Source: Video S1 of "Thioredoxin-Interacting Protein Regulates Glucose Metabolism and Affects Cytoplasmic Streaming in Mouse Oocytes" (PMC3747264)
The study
The authors inject double-stranded RNA against Txnip into immature, germinal vesicle (GV) stage oocytes from ICR mice, let them mature in vitro, and test what the gene does in oocyte maturation, meiosis and glucose metabolism.

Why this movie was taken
It is the control, for comparison with films of Txnip RNAi oocytes and of oocytes in high-lactate medium. Several oocytes, stripped of their surrounding cumulus cells, are seen in one field in greyscale transmitted light, with no fluorescent marker. The protocol holds oocytes for 8 h in medium with IBMX, which blocks GV breakdown, then moves them to plain M16 medium. The caption does not say whether these controls were injected; the paper lists buffer-injected oocytes as a separate group. Images were taken every 5 min for 16 h in an incubator (37°C, 5% CO2). Single panel; no clock or scale bar in the frames shown.

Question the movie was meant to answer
How do the appearance, the cytoplasm and the meiotic stage of control oocytes change during culture, and how fast?

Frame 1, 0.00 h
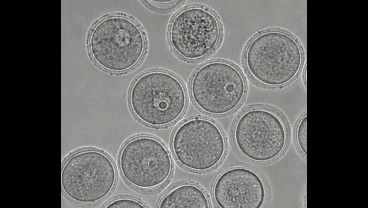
These are fully grown mouse oocytes, each enclosed in a zona pellucida and stripped of the cumulus cells that normally help feed it. Such oocytes wait in meiotic prophase I with an intact nucleus, the germinal vesicle (GV). High cAMP keeps PKA active and CDK1 off, and IBMX prolongs this arrest by blocking cAMP breakdown. In other work, washing it out lets CDK1 dissolve the GV within a few hours; a spindle then forms and moves to the cortex, and a first polar body follows after roughly 8 to 12 h, before arrest at metaphase II. Txnip binds thioredoxin and restrains glucose uptake in other cells, so the study asks whether meiosis and cytoplasmic health depend on it. These controls set the normal timetable.

The population is at or near the start: at least three oocytes show a round nucleolus, sharp in two, so their GVs are probably still intact. An upper oocyte has a clear, granular patch that could be a GV seen off focus or one starting to dissolve. In the others the GV may lie outside the focal plane or be gone already. No polar body is evident. Most cytoplasm is finely and evenly granular, but one oocyte is coarsely granular, probably unhealthy from the outset.

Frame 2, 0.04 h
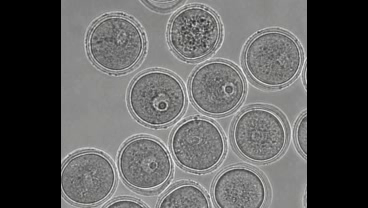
The oocytes stay in prophase arrest over these few minutes, and none visibly completes GV breakdown. The two sharpest nucleoli are still dense and round. In one of these oocytes a rim of granular cytoplasm now outlines the clear nucleoplasm, as expected while the nuclear envelope still keeps organelles out. CDK1 activity, though perhaps already rising as cAMP falls, has therefore probably not yet dismantled the lamina and envelope.

A nucleolus is clearer in the lower oocyte beside the central one, and a faint, ring-like nuclear outline appears in the central oocyte that looked empty before. A nucleus does not re-form in minutes at this stage, so a slight focus change probably brought these GVs into view. This weakens my earlier suggestion that oocytes without a visible GV might already have lost it. The upper oocyte's clear patch has faded, but defocus could explain that as well as early breakdown. The coarsely granular oocyte remains abnormal.

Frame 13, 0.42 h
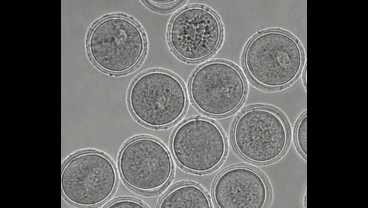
Several oocytes leave prophase arrest almost together by breaking down their GVs. The right-hand central oocyte loses its nucleolus between two images five minutes apart, by 0.07 h, and the lower oocyte's blurs and disappears over the same minutes. The left-hand central oocyte still has a complete GV at 0.07 h and none at 0.14 h, when the central oocyte's nuclear outline has gone too. The zonae and cell borders stay equally sharp throughout, so focus drift alone is unlikely. Active CDK1 probably phosphorylates the lamins and nuclear pores, opens the envelope and halts rRNA synthesis, so nucleolus and nucleoplasm disperse within minutes.

Granular cytoplasm now fills most of each former nucleus, leaving a small, irregular clear patch in the two central oocytes, probably where chromosomes are condensing, though they cannot be resolved. The upper-left oocyte keeps a nucleolus-free patch, so its GV may have broken down before filming. A similar patch in the upper-right oocyte comes into view only from about 0.1 h, which leaves its timing open. The near-synchrony fits a shared IBMX release before filming. No polar body is evident, and the coarsely granular oocyte is unchanged.

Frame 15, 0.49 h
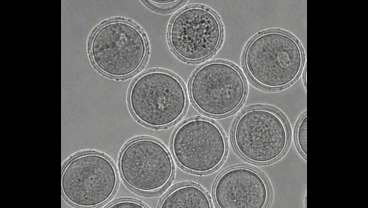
The oocytes stay in the early phase after GV breakdown, probably prometaphase I, when condensed chromosomes gather and microtubules begin to organise around them. No nucleolus returns in the oocytes that lost one, which supports true breakdown rather than defocus. The small organelle-poor patches persist but are being reshaped: in the left-hand central oocyte the patch is more distinct, with coarse dark granules beside it, while in its right-hand neighbour it is more diffuse. Microtubules growing around the chromosomes may be excluding or gathering organelles there, although slight focus changes could contribute and no spindle is resolved.

The upper-left oocyte shifts toward its neighbour, carrying its zona, patch and dark granules along. This is passive movement of the whole cell, not spindle migration. The upper-right oocyte keeps a rounded, nucleolus-free patch. No oocyte extrudes a polar body, as expected this early, and the coarsely granular oocyte shows no progress.

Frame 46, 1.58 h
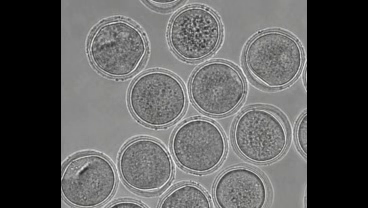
The right-hand central oocyte moves its probable chromosome region toward the middle of the cell. The organelle-poor patch left by its off-centre GV drifts steadily inward, from about a fifth of the oocyte's diameter off centre at 0.5 h to almost central by 1.5 h. In other mouse oocytes, actin-driven active diffusion still centres large objects during meiosis I (PMC7054987), and that could act here before a spindle migrates outward, although no spindle or chromosomes are resolved. The left-hand central oocyte's patch instead thins to a slanted streak by about 0.84 to 1.05 h and disperses, and the upper-right oocyte's patch becomes smaller but stays eccentric. Cytoplasmic granules rearrange quickly at first: images 20 min apart correlate at about 0.6 in the first hour and 0.7 in the second, as the cytoplasm settles after GV breakdown.

The cortex also begins to pull away from the zona. The upper-right oocyte flattens on one side by about 1.05 h, and by 1.40 h the upper-left one flattens too, the right-hand central one gains a pale cortical patch, and the lower-left one forms a sharp streak beside a clear area. So soon after GV breakdown these are probably flattened or folded cortex over perivitelline space rather than division, and no separate polar body is evident. The coarsely granular oocyte shows no visible progress.

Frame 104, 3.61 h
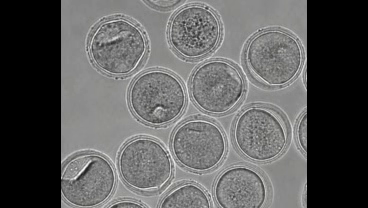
The oocytes are probably assembling meiosis I spindles while their surfaces fold. In the right-hand central oocyte the organelle-poor zone stays within a few micrometres of the centre and brightens steadily to about 3.5 h, as organelles are cleared from it. In other mouse oocytes the first spindle forms centrally and mitochondria gather around it during the 2 to 3 h after GV breakdown (PMC6959240), so this zone probably marks the spindle, though its fibres are not resolved.

The lower-left oocyte's streak lengthens by about 1.93 h and by 2.25 to 2.60 h is a sharp boundary beside a clear compartment with a few vesicles, which then barely changes. The upper-left oocyte's boundary lengthens more slowly. The left-hand central oocyte stays uniform until 2.95 h, then gains a small, rounded pale structure by 3.26 to 3.61 h, and a faint line appears near the central oocyte's edge. These structures grow over hours and none separates a small cell, so they are probably folds and pockets of perivitelline space over indented cortex, not cleavage furrows. In other mouse oocytes, cortical actin excludes myosin-II and lowers cortical tension in meiosis I (PMC7125192); a softer cortex could let the surface fold here. The coarsely granular oocyte shows no visible progress.

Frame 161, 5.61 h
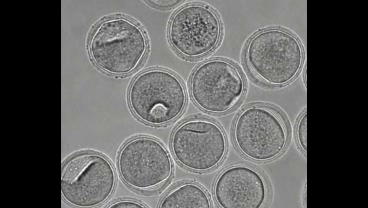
The right-hand central oocyte probably begins spindle migration. Its organelle-poor zone holds still near the centre until 5.0 h, then moves outward in about half an hour, by roughly a tenth of the oocyte's diameter, toward the nearby cortex, where the surface becomes more angular. This is about 5 h after GV breakdown. In other mouse oocytes, formin-2 actin around the spindle starts such movement and Arp2/3-driven cytoplasmic streaming then speeds it (PMC6959240), although no spindle fibres are resolved here. The zone moves alone while the cell border stays in place, so focus drift or rolling of the whole oocyte is an unlikely explanation.

Elsewhere the cytoplasm is at its calmest, with images 20 min apart correlating at about 0.8 or more in most oocytes. The left-hand central oocyte's rounded pocket widens mostly by 4.6 h and then slowly, the central oocyte's line lengthens, and a gap beneath the neighbouring lower oocyte broadens. These changes take hours, whereas polar body cytokinesis usually takes tens of minutes, which again favours indented cortex over furrows. The lower-left oocyte's compartment stays nearly static. The coarsely granular oocyte shows no visible progress.

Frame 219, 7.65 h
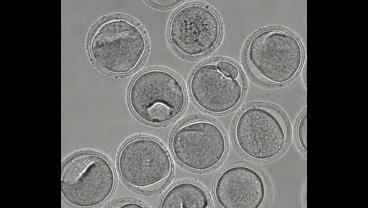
The right-hand central oocyte completes the first polar body extrusion. Its organelle-poor zone keeps edging outward after 5.6 h and by about 7.25 h lies close beneath the cortex as a rounded, outlined area, probably the spindle. The cortex holds its angular bulge between two indentations until 7.30 h, then opens out so that the whole oocyte is round at 7.42 h; one image later, at 7.49 h, a small cell with its own outline sits beside the former pale zone. So fast a switch after a long plateau fits checkpoint release: APC/C probably triggers homologue separation, and an actomyosin ring cuts beside the cortical spindle, sparing most cytoplasm for the egg. The granules are stirred at the same moment, as similarity between images 5 min apart falls from about 0.9 to about 0.45, although the change of shape contributes. Extrusion about 7.4 h after GV breakdown is near-normal timing.

Others follow closely. A bottom oocyte loses its flat face at 7.40 h and is cut by a dark cleft by 7.65 h, the same order of rounding and then cleavage. The upper-right oocyte develops a cortical notch from about 6.6 h, and the left-hand central one gains a pale cortical patch, perhaps marking its spindle. That oocyte's older pocket widens only slowly, which favours surface indentation. The coarsely granular oocyte does not divide.

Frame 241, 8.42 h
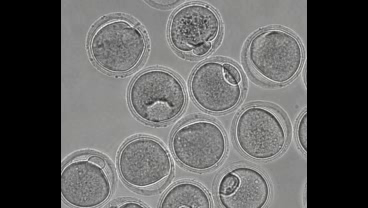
Anaphase I is now spreading through the population, with each oocyte dividing on its own schedule but finishing quickly. The lower-right oocyte indents at 7.89 h and has a separate, vesicle-containing polar body by about 8.2 h. The bottom oocyte's cleft closes around a small cell with its own outline by about 7.85 h, probably its polar body, which then slides toward the edge of view. Such speed fits an actomyosin ring contracting once APC/C has triggered homologue separation.

The coarsely granular oocyte bulges at 8.18 h and by 8.42 h pushes out a small cell over a deep furrow. Its abnormal cytoplasm therefore does not prevent division, although fragmentation is not excluded yet.

Between 8.28 and 8.42 h, the lower-left oocyte loses its long-lived slit and rounds up beneath a small, pale body, while the upper-left one loses its boundary and shows a notch. The slits open at the moment of division, which supports cortical folds rather than cleavage planes. Extrusion with cortical recoil is likely, but rolling within the zona could also expose an existing polar body.

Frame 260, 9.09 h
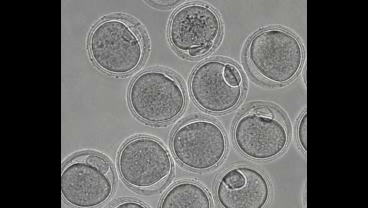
Meiosis I divisions continue oocyte by oocyte. The oocyte right of centre turns angular by 8.63 h and by 8.77 h has a separate, pale polar body and a rounded outline. An abrupt cut within about 10 min fits an actomyosin ring closing around the spindle midzone. The lower-left oocyte's pale body enlarges, then elongates, favouring true extrusion over rolling. In the upper-left oocyte the notch deepens from 8.5 h and frames a pale, outlined small cell by about 8.65 h, its polar body.

The left-hand central oocyte's long-lived pocket fades from 8.77 h and is gone by 9.09 h, when the opposite cortex, near its earlier pale patch, flattens away from the zona. Anaphase onset probably changes cortical tension and opens the fold, as in the oocytes that divided earlier, though rotation could contribute; no polar body is visible yet. The granules of the upper-left and right-of-centre oocytes are strongly rearranged during these divisions.

The coarsely granular oocyte keeps one small, flattening cell, favouring a polar body over fragmentation. The bottom oocyte's small cell slips out of view by 8.53 h while the oocyte stays round and does not regain its flat face, so it has probably divided. The upper-right, central and neighbouring lower oocytes show no clear extrusion.

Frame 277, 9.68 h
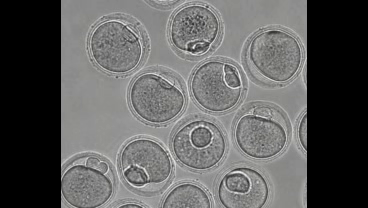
Three more oocytes finish meiosis I in this interval. The left-hand central one has a pale polar body above its flattened cortex by 9.19 h, supporting my guess that the loss of its old pocket marked anaphase. The neighbouring lower oocyte forms two deep clefts by 9.40 h and carries a separate small cell by 9.58 h. The central oocyte darkens at one cortical spot by 9.40 h, then by 9.58 h shows a round, sharply bounded body, probably a polar body seen nearly face-on rather than a vacuole. In all three the egg's own granules are suddenly displaced: similarity between images 5 min apart, above 0.9 beforehand, falls to between 0.4 and 0.7 at extrusion. Cleavage, cortical recoil and probably cytoplasmic streaming together stir the egg. Long plateaus followed by abrupt cleavage again suggest that APC/C timing, rather than ring contraction, sets most cell-to-cell variation.

Polar bodies are also remodelling: the lower-left one is pinched into two rounded lobes by 9.30 h, and that of the right-hand central oocyte becomes pinched by 9.68 h. Residual cortical contractility may only deform these cells or may divide or fragment them. The upper-right oocyte still shows no clear extrusion.

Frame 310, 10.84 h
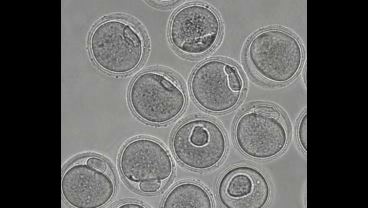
Most of these oocytes have finished meiosis I and are probably rebuilding a spindle for metaphase II arrest, though none is resolved. Their cytoplasm settles within about an hour of extrusion, with granules again moving only a little between images. The more obvious activity is now in their polar bodies. The lower oocyte's polar body shifts along the cortex, rounds up by about 9.9 to 10.5 h, then settles against a flattened oocyte surface, leaving small dark fragments near the old cleft. The central oocyte's round body sprouts a lobe by 10.25 to 10.46 h, retracts it and turns angular, which favours a polar body over a vacuole.

The lower-left polar body's two lobes become one by 10.07 h, and the right-hand central one's pinch smooths by 10.84 h, so residual actomyosin contractility probably causes reversible deformation rather than division. The coarsely granular oocyte's small cell spreads into a broad crescent; flattening is likelier than fusion, since a boundary persists.

The upper-right oocyte turns angular near 10.1 to 10.25 h and then rounds partly, without a visible polar body; one could lie out of focus.

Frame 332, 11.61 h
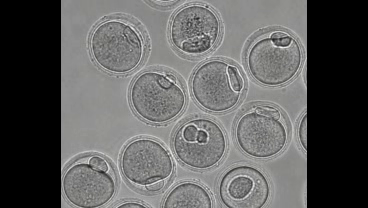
The upper-right oocyte finally completes meiosis I, about four hours after the first clear division here. A pale, organelle-poor area forms beneath its cortex by 11.09 h, probably over the spindle, and becomes a rounded bulge by 11.23 h. A dark cleft cuts in at 11.37 h, and by 11.61 h a separate small cell sits beneath the zona while the oocyte rounds up. This weakens my suggestion that its polar body was already present but out of focus. Its late but rapid cleavage fits delayed APC/C activation rather than a weak actomyosin ring. The cleft and polar body also shift around the zona, so the oocyte probably rotates as it recoils.

In the central oocyte, the polar body sprouts a lobe by 11.09 h, constricts from 11.37 h and ends as two rounded bodies still touching. This could be division, fragmentation or another reversible deformation. The coarsely granular oocyte's small cell becomes more irregular, while most other oocytes stay stable, consistent with metaphase II arrest.

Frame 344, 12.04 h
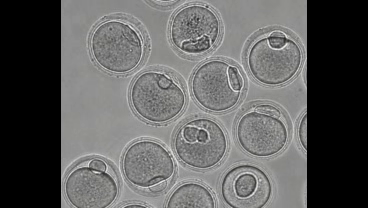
The oocytes appear to be holding at metaphase II, with no new division, as expected if cytostatic factor keeps APC/C inhibited and CDK1 active until fertilization, although no spindle is resolved. Their cytoplasm is now smoother than before division: granule contrast has dropped by roughly a fifth to two fifths in the oocytes whose cytoplasm can be measured clear of the polar body. The large dark organelle clusters of the early hours have probably dispersed, perhaps helped by the stirring at extrusion, though a small change of focal level could add to this. The granules still change places slowly.

The polar bodies are rounding up. The upper-right oocyte's newly made one first sits flat against the cortex at 11.68 to 11.75 h, then becomes lens-shaped and nearly round by 12.04 h, shifting slightly around the oocyte. The lower-left corner oocyte's goes gradually from oval to round, and the lower-right oocyte's becomes narrower and smoother. Cortical tension may be drawing them toward a sphere, though active contraction or rotation would also change the profiles.

The central oocyte's two bodies stay touching, so division and reversible pinching remain unresolved. The coarsely granular oocyte's small cell regains a smoother, lobed boundary, which argues against progressive fragmentation so far, while its cytoplasm remains abnormal.

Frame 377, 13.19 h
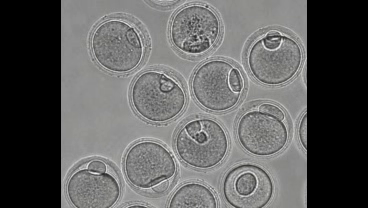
The eggs remain undivided, consistent with metaphase II arrest, while their polar bodies keep changing shape. The right-of-centre oocyte's polar body draws in from a flat, crumpled crescent to a compact bulge by 12.63 h, then spreads along the cortex again by 13.19 h. The upper-right one flattens to a lens at 12.63 to 12.81 h and deepens again by 12.98 h. Such reversals are hard to explain by simple relaxation toward a sphere; they suggest continuing actomyosin contractility, although movement against the egg may contribute.

The central oocyte's two bodies become more unlike, the larger turning wedge-shaped and pale while the smaller stays compact and dark. They still touch, so a narrow bridge may persist and the partition is not settled. The left-hand central polar body gains a notch and an internal boundary by 13.19 h, perhaps an early lobe. The coarsely granular oocyte's small cell breaks into an irregular, granular outline from about 12.63 h, reviving the possibility of blebbing or fragmentation.

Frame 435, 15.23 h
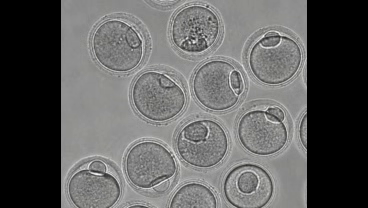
The eggs hold at metaphase II for two more hours, undivided and finely granular, while their polar bodies keep deforming. In the central oocyte, the neck between the two bodies widens over 13.30 to 13.40 h until one continuous outline remains, and it stays a single, lobed cell to 15.23 h. A bridge therefore probably persisted and the pinch relaxed; the progressive widening makes one body simply passing behind the other less likely. The left-hand central polar body likewise loses its notch and internal boundary by 13.86 h.

Residual actomyosin contractility without a stable midzone would give such incomplete, reversible furrows. The right-of-centre polar body gathers from a crescent into a compact cell by 14.21 h, slides over the egg, then crumples by 15.23 h. The upper-right one deepens by 14.88 h and flattens again, and the lower-right one lengthens and then rounds.

The eggs' granules keep changing places, so that images an hour apart correlate at about 0.65. Arrest thus halts the cell cycle but not cytoplasmic movement, although at 5 min per image no directed streaming path can be resolved. The coarsely granular oocyte's small cell stays irregular but in one piece, and its cytoplasm does not recover.

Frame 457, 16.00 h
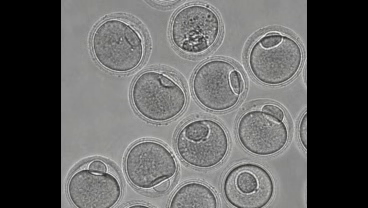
The eggs end the film undivided and, apart from the coarsely granular one, finely and evenly granular, as expected of metaphase II arrest held by cytostatic factor. Their polar bodies still change shape. The right-of-centre one uncrumples from 15.47 h and spreads along the cortex, a further reversal that favours persistent contractility. The right-hand central one draws in its pinched tip by about 15.6 h and becomes a smooth lens, while the upper-right one flattens. The upper-left polar body's outline fades, probably as it flattens or leaves focus, since no degeneration is evident.

The coarsely granular oocyte worsens: dark granules and small vesicle-like outlines gather beside its small cell and obscure their boundary. This probably reflects blebbing or early fragmentation, so my earlier preference for flattening there now looks weaker, though no membrane rupture is visible.

The controls' baseline is thus GV breakdown around the start, a quiet cytoplasm through spindle assembly, polar body extrusion at about 7.5 to 11.6 h with a burst of cytoplasmic rearrangement in each egg, and then a smoother cytoplasm whose granules keep moving slowly.

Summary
Fully grown mouse oocytes wait in prophase I while high cAMP keeps CDK1 off. From other work, CDK1 activation dissolves the GV, and APC/C later triggers homologue separation and a very unequal division. Three oocytes begin with visible nucleoli and lose them by about 0.07 to 0.14 h; the others may have started earlier or had their GVs out of focus. In the right-hand central oocyte the organelle-poor zone left by the GV moves to the cell centre by 1.5 h, brightens, and shifts toward the cortex at 5.0 to 5.5 h, probably marking spindle assembly and migration. From about 1 h, cortices flatten and fold away from the zona. That oocyte then rounds up and extrudes the first polar body at 7.42 to 7.49 h. Most others follow by 9.6 h, and the upper-right one by 11.61 h. Each division coincides with a burst of granule rearrangement. The eggs then stay undivided, consistent with metaphase II arrest, with smoother cytoplasm, slowly moving granules and polar bodies that keep deforming. The coarsely granular oocyte pushes out a small cell by 8.42 h, which later becomes irregular and probably blebs or fragments.

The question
The movie answers this largely. All nine finely granular oocytes that can be followed carry a polar body, first seen between about 7.5 and 11.6 h, and a bottom oocyte probably divides near 7.7 h before its polar body leaves the field. The cytoplasm is rearranged quickly in the first hour, calms to about 7 h, is stirred at extrusion (similarity of images 5 min apart falls from about 0.9 to 0.4 to 0.8), and then moves slowly. Its granule contrast falls by roughly a fifth to two fifths in most measurable oocytes. The authors describe faster streaming in these controls than in the Txnip RNAi and lactate films. At 12 to 16 h, images an hour apart correlate at about 0.65 here, 0.73 under RNAi and 0.90 in lactate, which agrees, clearly for lactate and weakly for RNAi, where oocytes overlap the controls. The RNAi oocytes stay coarsely granular, the lactate ones become more so, and neither film shows an evident polar body in the frames checked. Spindles, chromosomes and metaphase II itself are inferred, directed flow is not resolved at 5 min per image, and the time of IBMX removal is unknown.

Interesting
1. The three visible GVs break down within minutes of each other, yet polar body extrusion spreads over about four hours. Spindle assembly or checkpoint release may vary between cells. The spread is fairly certain, its cause is not. Filming labelled chromosomes with a securin or cyclin B reporter, with and without an MPS1 inhibitor, would test this.

2. Cortical folds last for hours and open around division: the right-hand central and bottom oocytes become round minutes before the polar body is cut, and the lower-left, upper-left and left-hand central ones lose their slits or pocket around it. Low cortical tension in meiosis I (known from other mouse oocytes, PMC7125192) that rises at anaphase could explain this (moderately sure). Myosin imaging and micropipette aspiration timed to anaphase would test it.

3. The granules are stirred at every extrusion. Actin-driven streaming, cortical recoil and rotation could all contribute, and this film cannot separate them. Imaging mitochondria every few seconds, with an Arp2/3 or formin inhibitor added just before anaphase, would show which dominates.

4. Polar bodies pinch, lobe and relax; the central one looks like two bodies at 11.61 h, but the neck between them widens into one outline at 13.3 to 13.4 h. Contractility without a stable midzone is likely. Membrane-labelled confocal stacks with and without blebbistatin, added after extrusion, would test it.

